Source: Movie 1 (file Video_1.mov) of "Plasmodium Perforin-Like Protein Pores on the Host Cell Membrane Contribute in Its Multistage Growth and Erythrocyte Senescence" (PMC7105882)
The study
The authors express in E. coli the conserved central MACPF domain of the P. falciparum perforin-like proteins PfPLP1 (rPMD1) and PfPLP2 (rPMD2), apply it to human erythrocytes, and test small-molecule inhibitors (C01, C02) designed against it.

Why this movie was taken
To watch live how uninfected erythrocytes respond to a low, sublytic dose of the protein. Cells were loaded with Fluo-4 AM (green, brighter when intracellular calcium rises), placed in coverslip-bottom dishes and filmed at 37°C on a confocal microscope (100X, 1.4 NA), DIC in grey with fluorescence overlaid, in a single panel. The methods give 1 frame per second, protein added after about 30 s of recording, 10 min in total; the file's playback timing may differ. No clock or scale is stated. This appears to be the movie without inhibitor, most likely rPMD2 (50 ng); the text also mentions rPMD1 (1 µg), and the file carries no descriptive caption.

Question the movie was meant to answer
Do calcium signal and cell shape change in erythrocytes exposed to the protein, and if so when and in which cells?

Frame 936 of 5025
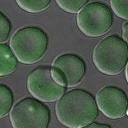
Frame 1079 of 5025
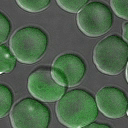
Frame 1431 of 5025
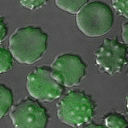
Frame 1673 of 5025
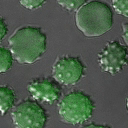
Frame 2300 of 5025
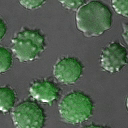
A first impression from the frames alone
Calcium enters every cell, yet small-molecule dye stays inside to the end, which is hard to square with wide pores that remain open. Seen: Fluo-4 climbs smoothly over roughly 300 file frames (frames 740-1079) in every cell and then stays high, with only small drifts, until frame 5017; no cell abruptly loses dye or DIC contrast or swells. Established: MACPF pores in other systems are typically nanometres wide and pass molecules much larger than free Fluo-4, and even a few persistent wide pores should quickly fill a small cell with calcium and drain a small dye. Inference: the lesions may be few and short-lived, incompletely assembled, resealed or shed, or the protein may provoke an endogenous calcium pathway (for example a mechanosensitive channel) by deforming the membrane. Dye bound to haemoglobin or other proteins could also be retained. The paper's simple picture of pore, then calcium, does not separate these.

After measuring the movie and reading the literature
Calcium floods red cells, but dye seems retained
After a low dose of a malaria pore protein, 14 of 14 red cells that could be outlined filled with calcium within seconds of each other, and in 6 of 6 followed cells the small reporter dye stayed within 8% of its brightness over the last three minutes, which hints against wide holes that stay open but was never tested with a dye that ignores calcium.

The deciding test is missing: no dye that ignores calcium was loaded, so dye retention is inferred from brightness, and the cause of the calcium entry is untested. It rests on one movie.

A low dose of the malaria perforin domain makes red cells take up calcium, crenate and round up. The reader noticed that the calcium dye, under a thousand daltons, seems to stay inside, and argued that this sits badly with wide pores that remain open.

The observation holds in what could be counted. After allowing for repeated frames (about 314 distinct images), Fluo-4 rises in 14 of 14 segmented cells, half-rise at 57.5 +/- 1.5 s. That count favours responders, because cells were outlined by their later brightness; by eye no dark cell is seen. In 6 of 6 followed cells, late brightness is 0.92-1.00 of its value at 110-150 s: nearly level, but with a small consistent decline of about 4%. Summed signal per cell falls by about a third to a half in some cells, and so does projected area, as rounding in an optical section would produce.

The meaning depends on an assumption. Brightness reports dye content only if the dye is nearly saturated with calcium. Plateaus that track resting brightness (r = 0.71) fit that but have other explanations. Granting it, dye leaves roughly 8 to 30 times more slowly than one open 12 nm channel would allow (my diffusion estimate). The near-simultaneous rise mildly disfavours only a few random lesions per cell. Many small lesions, or a host channel, fit better.

Neither is settled. Small arc-shaped pores are known for the related toxin pneumolysin. The same group reports that lanthanum and EGTA curb rPLP2-evoked calcium in erythrocytes, which suits a host channel but is unspecific. Activating Piezo1 alone gives calcium and echinocytes. Masked dye loss, or a brief wide opening, remains possible: rounding raises central signal and could hide early loss.

The inhibitor movies (0 of 2) do not help: no rise occurs, but no cell-localised dye is visible either.

The paper already concludes that smaller pores form at sublytic dose because calcium enters without lysis, and Fig 2A shows fluorescence persisting. Its 24 nm rings and dextran uptake come from separate assays, the dextran one under lysis conditions, so there is no strict contradiction. What remains new is per-cell timing and a conditional bound on dye loss: a modest constraint of a known kind.

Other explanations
1. Endogenous calcium pathway (e.g. Piezo1) opened by the protein: about 20%. For: synchrony and retained dye; Piezo1 activation by Yoda1 gives Ca2+ entry plus echinocytes; the same group reports that LaCl3, which they call a channel blocker, and EGTA each greatly reduce rPLP2-evoked calcium in erythrocytes (text only, their Fig S3A not seen). Against: La3+ is unspecific; no specific blocker was tried.

2. Dye loss masked, or dye immobilised, so wide pores remain allowed: about 17%. For: intensity-only dye; rounding cells concentrate signal (central patch of cell L rises from about 25 to 45), so some early loss could be hidden; 6 of 6 cells drift slightly down. Against: compensation would have to leave late brightness nearly level in all six. The related dye Fluo-8 is exported from red cells and released by SDS, so such dyes are not generally immobile, but Fluo-4 was not tested there.

3. Wide but short-lived pores (closed, resealed or shed): about 13%. For: one calcium entry is enough if pumping is slow. Against: the rise lasts over 10 s and calcium does not recover by 314 s; yet a brief opening with modest early dye loss is not excluded.

4. Non-MACPF effect of the preparation or of addition (contaminant, ionophore-like agent): about 8%. For: complete, near-synchronous response; no buffer-only movie; inhibitor movies lack visible dye. Against: flow cytometry shows a modest shift with rPMD2 that inhibitors partly reverse (Fig S5C), although that does not rule out a contaminant.

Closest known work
Nearest: PMC7105882 (source, opened): same movie, and already infers smaller sublytic pores from calcium without lysis. What is left as new is only the per-cell timing and the conditional bound on dye loss.
PMC7839052 (opened in passages): same group, rPLP2; EGTA and LaCl3 strongly reduce erythrocyte calcium influx. Same family and cell; no dye-retention or pore-size test in what I read.
PMC4043118 (opened in passages): pneumolysin arcs form pores; reviews lesions from about 1-2 nm. Same idea in a related superfamily; different protein, liposomes.
PMC4823331 (opened in passages): at low concentration, pneumolysin lysis of red cells depends on arc oligomers. Lysis, not calcium or dye.
PMC3116868 (opened in passages): sublytic E. coli alpha-haemolysin raises calcium in dye-loaded rabbit erythrocytes within about 80 s, with some cells unresponsive; it cites shrinkage and crenation by Skals 2010 (not opened). Unrelated toxin, lifetime imaging.
PMC10813235 (opened in passages): Piezo1 activation gives calcium entry and echinocytes with no pore protein.
PMC4078004 (opened in passages): Fluo-8 efflux from red cells.
PMC10325081 (opened in passages): PPLP1/PPLP2 double-null parasites egress normally, limiting physiological weight.
PMC7522308 (opened in passages): review; no sublytic pore-size data in what I read.

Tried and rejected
Display clipping: few saturated pixels, different plateaus per cell. Summed projected fluorescence as evidence of dye loss: rejected as proof, because it follows projected area while mean brightness is nearly level. Perfect retention: rejected, because 6 of 6 cells sit at or slightly below their 110-150 s level. The 40,000 s bound from the early plateau: rejected, thickening confounds it. Extracellular dye release as a direct test: background change is negligible but dilution makes it uninformative. Declines after 70 s in edge cells: fixed masks that crenating cells move out of. Gardos-type volume loss: not claimed, since rounding may explain the smaller area. Inhibitor movies as a loaded negative control: rejected, no cell-localised green at any time. Counting 14 of 14 as proof of many lesions: downgraded, because segmentation used post-rise brightness. Searches found no direct report of Fluo-4 retention during sublytic MACPF attack on red cells.

